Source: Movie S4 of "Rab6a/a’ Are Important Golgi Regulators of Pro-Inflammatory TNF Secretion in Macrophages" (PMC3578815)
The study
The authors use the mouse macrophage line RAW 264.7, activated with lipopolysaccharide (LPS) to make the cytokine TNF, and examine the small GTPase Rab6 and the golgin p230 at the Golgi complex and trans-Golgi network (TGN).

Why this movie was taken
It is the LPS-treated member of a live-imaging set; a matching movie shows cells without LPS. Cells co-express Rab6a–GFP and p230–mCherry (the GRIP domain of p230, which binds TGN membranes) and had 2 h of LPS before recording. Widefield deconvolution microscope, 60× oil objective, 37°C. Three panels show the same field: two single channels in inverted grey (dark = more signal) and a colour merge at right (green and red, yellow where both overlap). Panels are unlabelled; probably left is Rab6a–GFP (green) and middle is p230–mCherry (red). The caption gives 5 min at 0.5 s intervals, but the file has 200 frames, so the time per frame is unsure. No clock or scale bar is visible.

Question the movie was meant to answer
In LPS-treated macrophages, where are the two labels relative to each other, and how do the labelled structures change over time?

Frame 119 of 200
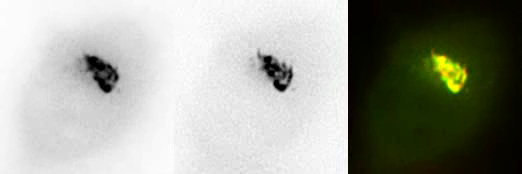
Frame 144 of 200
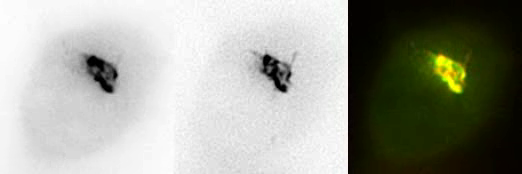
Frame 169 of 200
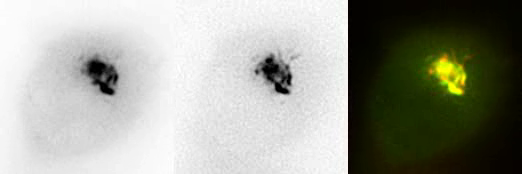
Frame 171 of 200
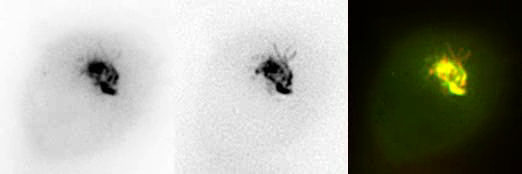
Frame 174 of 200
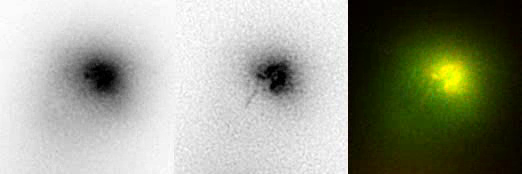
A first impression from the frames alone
Two Golgi tubules with opposite label bias at the same moment. Seen: around frames 137-144 the strand at the old hook end is better marked, and reaches farther, in Rab6a, while the outer-arm tubule is p230-rich with weak Rab6a. A single exposure, bleaching or whole-field focus difference should bias both tubules the same way, so each acts as an internal control for the other. Known: Rab6 and Arl1/GRIP domains bind Golgi membrane by separate recruitment. Inference: this Golgi may make at least two tubule classes, or tubules at different stages of exchanging Rab6 for Arl1. The tubules may lie at different heights and the channels focus unequally, so this is suggestive only.

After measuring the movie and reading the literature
Rab6a-rich and p230-rich Golgi carriers appear together
In one activated macrophage, a small Rab6a-rich carrier with little p230 lies on one side of the Golgi while a p230-rich tubule with some Rab6a stands on the other, which is the mixture of carriers that the source paper already reports and counts.

First, the limits. This is one pair of objects in one cell. A z-stack, bead registration and swapped fluorophores would be needed to exclude optics, and are not available. Neither separate tubule classes nor a sequence of stages was tested.

The Golgi sends out membrane tubules and small carriers. The first reader saw a strand stronger in Rab6a on one side and a tubule stronger in p230 on the other, in the same frames. That is there. On the left, a Rab6a streak stretches outward and leaves a spot that stays for frames 140-146. On the right, a tubule is strong in p230 and weaker in Rab6a. The biases are opposite in 8 of 8 frames, or 7 of 8 when the weaker label is given its best nearby value. The ratios differ about 15-fold at peaks and about 10-fold along lines, in display units. Registration is about half a pixel. Shifting p230 by up to four frames recovers no partner for the Rab6a object.

Other measurements soften the contrast. p230 is above noise near the streak in frames 137-138, with a visible spot in 138, and again near the outer site in 145 and 151; it is at noise in 140-144. The nub still attached at the hook end is p230-rich in frame 144. So the left object is a Rab6a-rich carrier lying beyond a p230-rich nub, not evidence that this end of the Golgi is Rab6a-only. The right tubule is not free of Rab6a.

The movie without LPS also has p230-rich tubules and Rab6-only objects, but together above threshold in only 2 of 200 frames, a weak repeat. The T27N movie cannot test it.

The best account is that carriers of this Golgi differ in Rab6a and p230 content. Whether they are lasting classes, or stages in which p230 stays near the base while Rab6a leaves at the tip, cannot be told. Unequal focal depth remains possible.

The source paper already reports the essential fact. It describes Rab6, p230 and double-positive tubules, says that the two can lie on separate tubules or together, and notes Rab6 distal to p230 after LPS. Fig 7C counts the three kinds in eight cells; EM shows p230-only and double-labelled membranes. Figs 1, 5, 8, 9 and S1-S3 add no tubule comparison. RAB6 exit hotspots are known in HeLa. What remains new is only the measurement of this pair.

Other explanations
1. Stages of one carrier (p230 near the base, Rab6a on the tip that leaves). For: the paper describes this arrangement after LPS; the Rab6a object lies beyond a p230-rich nub; p230 near the streak at frames 137-138 then falls to noise at 140-144; in S3 frames 60-62 Rab6a runs past p230. Against: fission was not followed, and p230 signal is intermittent again at 145 and 151. About 40% as the mechanism; compatible with a composition difference.
2. Depth or chromatic focus difference. For: widefield, no z-stack, so not excluded. Against: narrow ridges of equal width in both channels on the tubule, and a large swing. Similar widths do not prove equal height, since deconvolution and smoothing set much of the width. About 15%.
3. Sequential exposure. p230 at the Rab6a peak is 1.4-3.5 for shifts of -4 to +4 frames, with no recovered partner; the outer spot is stationary. Under 5%.
4. Noise, bleaching, scaling, registration: measured noise and registration do not explain it; a global scale cannot reverse between objects. Under 3%.

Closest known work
Nearest: PMC3578815 (source, opened): same cells and probes, the same statement that Rab6 and p230 occur on separate or shared tubules, with counts. Left as new: only the numbers for this one pair. PMC5665954 (opened passages): RAB6 vesicles exit at hotspots, often Golgi extremities, in HeLa; no p230/Rab6 carrier ratio in the passages read. PMC7997971 (search opening only, not opened): distinct TGN zones in plants. PMC5267433 (search opening only, not opened): golgins capture different carriers.

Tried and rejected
First script failed on import. A manual line for the frame 35 tubule missed it and was discarded (a check 'lefttub35'). The first S3 detector missed visible p230 tubules; a scale-matched one found them, so the S3 and S4 counts come from different settings and should not be compared. Saturated core prevents a core reference ratio. My first version said that no p230 spot appears at the left site and gave p230 as mostly noise; frames 137-138, 145 and 151 correct that. Stable export sites were not tested.

